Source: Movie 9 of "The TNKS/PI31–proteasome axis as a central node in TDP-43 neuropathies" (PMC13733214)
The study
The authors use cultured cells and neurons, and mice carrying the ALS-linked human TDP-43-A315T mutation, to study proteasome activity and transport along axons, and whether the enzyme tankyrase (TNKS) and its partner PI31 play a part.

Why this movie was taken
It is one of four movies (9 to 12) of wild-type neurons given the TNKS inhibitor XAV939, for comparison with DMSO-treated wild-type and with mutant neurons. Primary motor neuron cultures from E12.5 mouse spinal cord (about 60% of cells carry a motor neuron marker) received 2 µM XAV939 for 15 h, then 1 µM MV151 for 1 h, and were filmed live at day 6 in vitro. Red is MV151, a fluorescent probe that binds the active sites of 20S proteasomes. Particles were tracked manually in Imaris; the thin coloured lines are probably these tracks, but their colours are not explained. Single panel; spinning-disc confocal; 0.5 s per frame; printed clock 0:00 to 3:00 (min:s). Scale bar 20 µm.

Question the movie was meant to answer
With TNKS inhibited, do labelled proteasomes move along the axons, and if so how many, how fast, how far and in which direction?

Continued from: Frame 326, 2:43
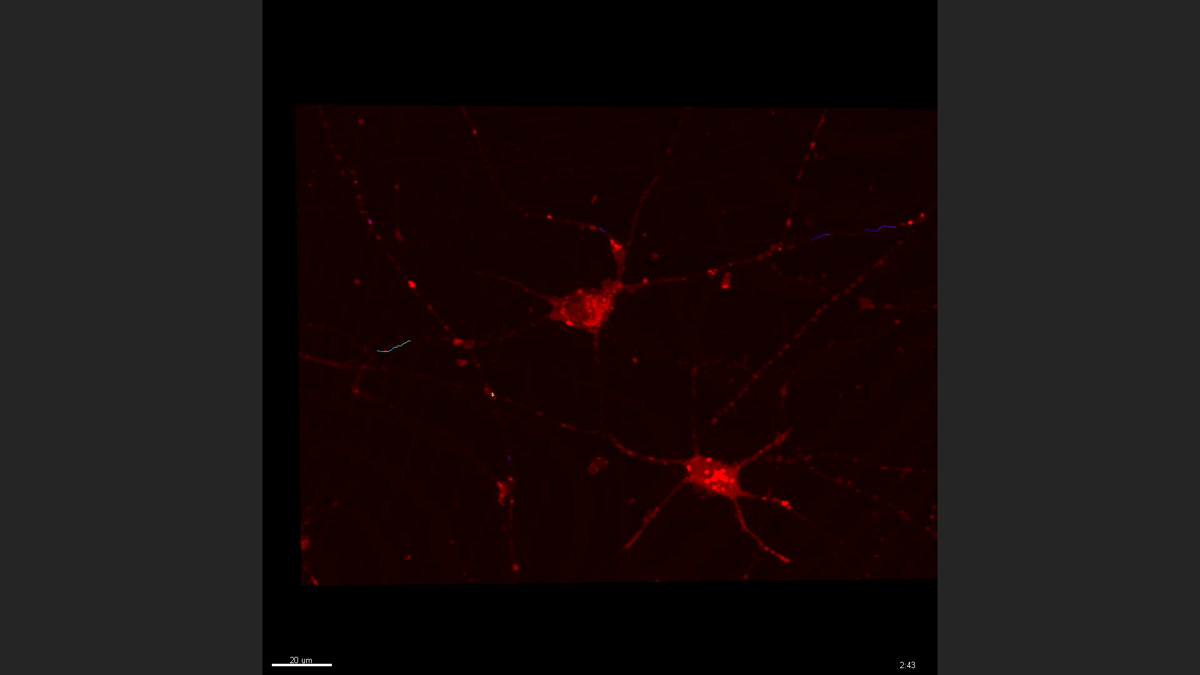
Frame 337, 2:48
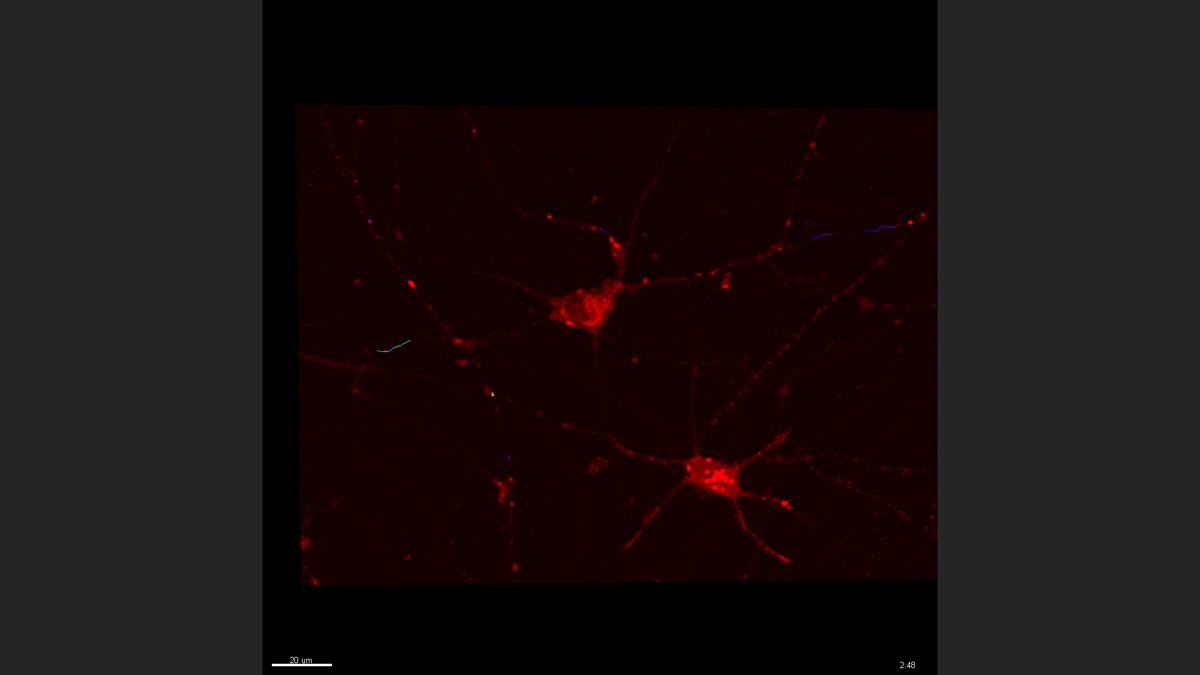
The inward cargo in the process on the far side of the upper soma is now clear of the stationary cluster. The proteasome-labelled spot separates from it within the first second or two and by 2:48 lies 4 to 5 µm closer to the soma, while the cluster stays behind. It has moved about 3.5 µm since 2:43, roughly 0.6 to 0.7 µm/s, somewhat faster than its 0.4 µm/s before the cluster and well within the range for motor-driven transport, probably by dynein if this is an axon. The spot could instead be a different particle released from the cluster, but its steady approach, overlap and exit favour one cargo passing.

The cargo that had reversed in the long neurite leading to the swelling shifts about 1 µm outward and back, with no net gain. At the far end of the inward cargo's process, the dim spot that emerged from the outer parked pair moves on about 2 µm toward the soma.

The large beaded-process cluster and most others stay parked. With TNKS inhibited, inward runs can thus continue past a parked cluster.

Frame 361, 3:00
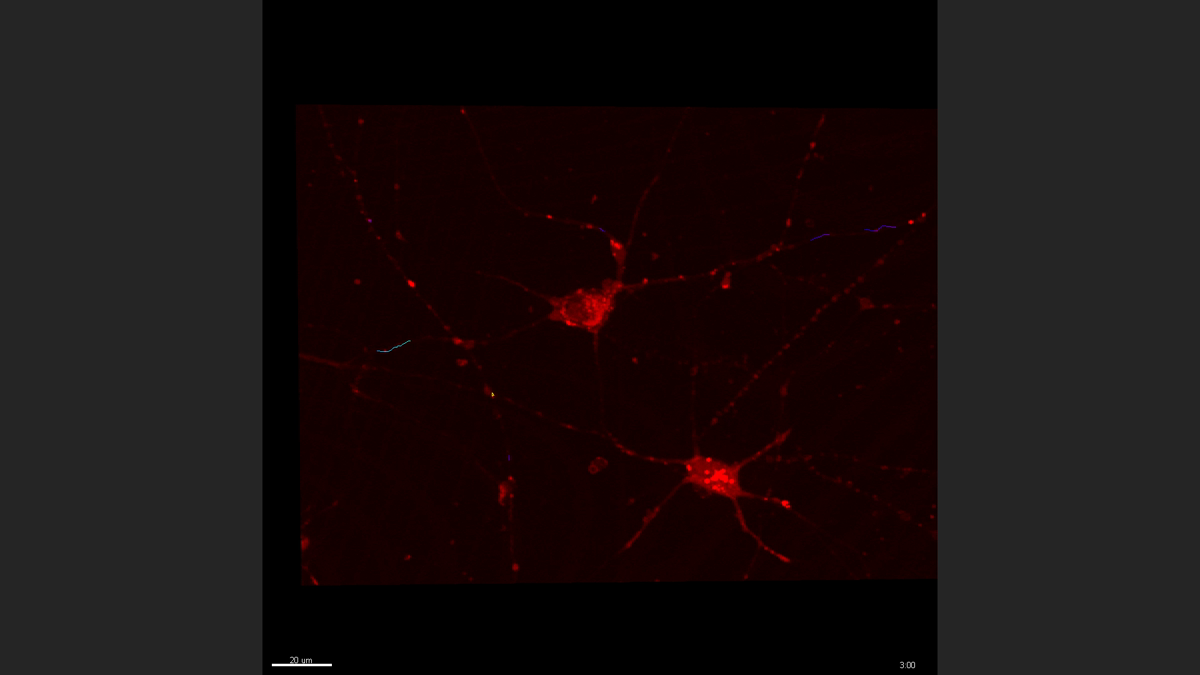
Two cargoes now run in opposite directions in different neurites that appear to belong to the upper neuron. In the long neurite leading to the swelling, the hovering proteasome-labelled cargo resumes moving outward, covering about 7 µm in 12 s (roughly 0.6 µm/s, faster toward the end). Its back-and-forth since 2:37 now looks like an interruption within a longer outward run. The cargo is nearly back where it first appeared, so fast runs gave almost no net delivery. If this is an axon, kinesin probably now dominates over dynein.

On the other side of the soma, the cargo that passed the stationary cluster continues about 6 µm inward, near 0.5 µm/s, slowing toward the end; the cluster stays behind. Far out in the same process, the dim spot that left the outer parked pair also runs several microns inward and then fades.

The large beaded-process cluster and most others remain parked. At the movie's end, TNKS inhibition has left bidirectional movement possible in a few cargoes; any change in number, speed or range needs the DMSO comparison.

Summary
Neurons spread active proteasomes through long neurites, and motors on microtubules can probably move some of them as clusters or on organelles. In these TNKS-inhibited wild-type neurons, most MV151-labelled clusters stayed parked for three minutes, but a minority moved throughout. In one process of the upper neuron, an outer cargo travelled about 31 µm inward from 0:00 to 1:06 and caught another, while a fainter spot moved outward until about 1:06 and then turned back. From about 1:36 a leading cargo ran from this group about 36 µm inward by 3:00, passing a stationary cluster. In a second neurite, a cargo ran inward from 2:07 to 2:18 at about 0.9 µm/s, paused, then moved outward almost to where it first appeared. Left of the crossing, a faint tracked particle ran about 12 µm between 0:46 and 1:02. A cluster in the descending neurite, parked for over a minute, moved about 5 µm from 1:15 to 1:24, and a small spot left the crossing after 1:36. Dynein and kinesin are the probable motors, but neither was labelled.

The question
The movie answers it partly. Labelled proteasomes do move with TNKS inhibition: I saw at least eight cargoes that shifted 4 µm or more, though meetings and separations make the exact count uncertain. Most runs were at about 0.3 to 1 µm/s, and net distances ranged from a few microns to about 36 µm, pauses included. The longest runs were inward, but two cargoes moved both outward and inward, and a spot left the swelling outward. Calling these retrograde or anterograde assumes the neurites are axons of the upper neuron. Several movers followed no displayed track, so my count may differ from the authors'. Without DMSO, XAV939's effect cannot be judged, nor does this movie show that TNKS was fully inhibited.

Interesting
First, cargoes reversed: one ran inward, paused and went outward (2:07 to 3:00), and a fainter one turned from outward to inward (about 1:06). Each may carry opposing motors. I am confident of the first reversal, and of the second's inward return, but not of the motors, because a dendrite's mixed microtubules would also allow it. Imaging EB3 comets with an axonal marker, then acutely blocking dynein or kinesin, would test this.

Second, cargoes in one process met, overlapped and separated (0:17 to 1:48), and one later slowed at a stationary cluster and passed it (2:30 to 2:44). Parked clusters could be brief obstacles or exchange sites. I am confident of the meetings, less sure which particle left each time. Photoconvertible proteasome subunits would separate passage from exchange.

Third, the large beaded-process cluster took up two smaller spots (about 0:38 and 1:36), shifted about 6 µm toward the crossing by 2:18, then drifted back 1.5 to 2 µm. It may be a tethered organelle, such as a lysosome holding probe, pulled by competing motors. The shift is clear, its cause is a guess; neurite pulling is possible. Co-imaging LAMP1, a tagged proteasome subunit and a membrane marker would distinguish these.

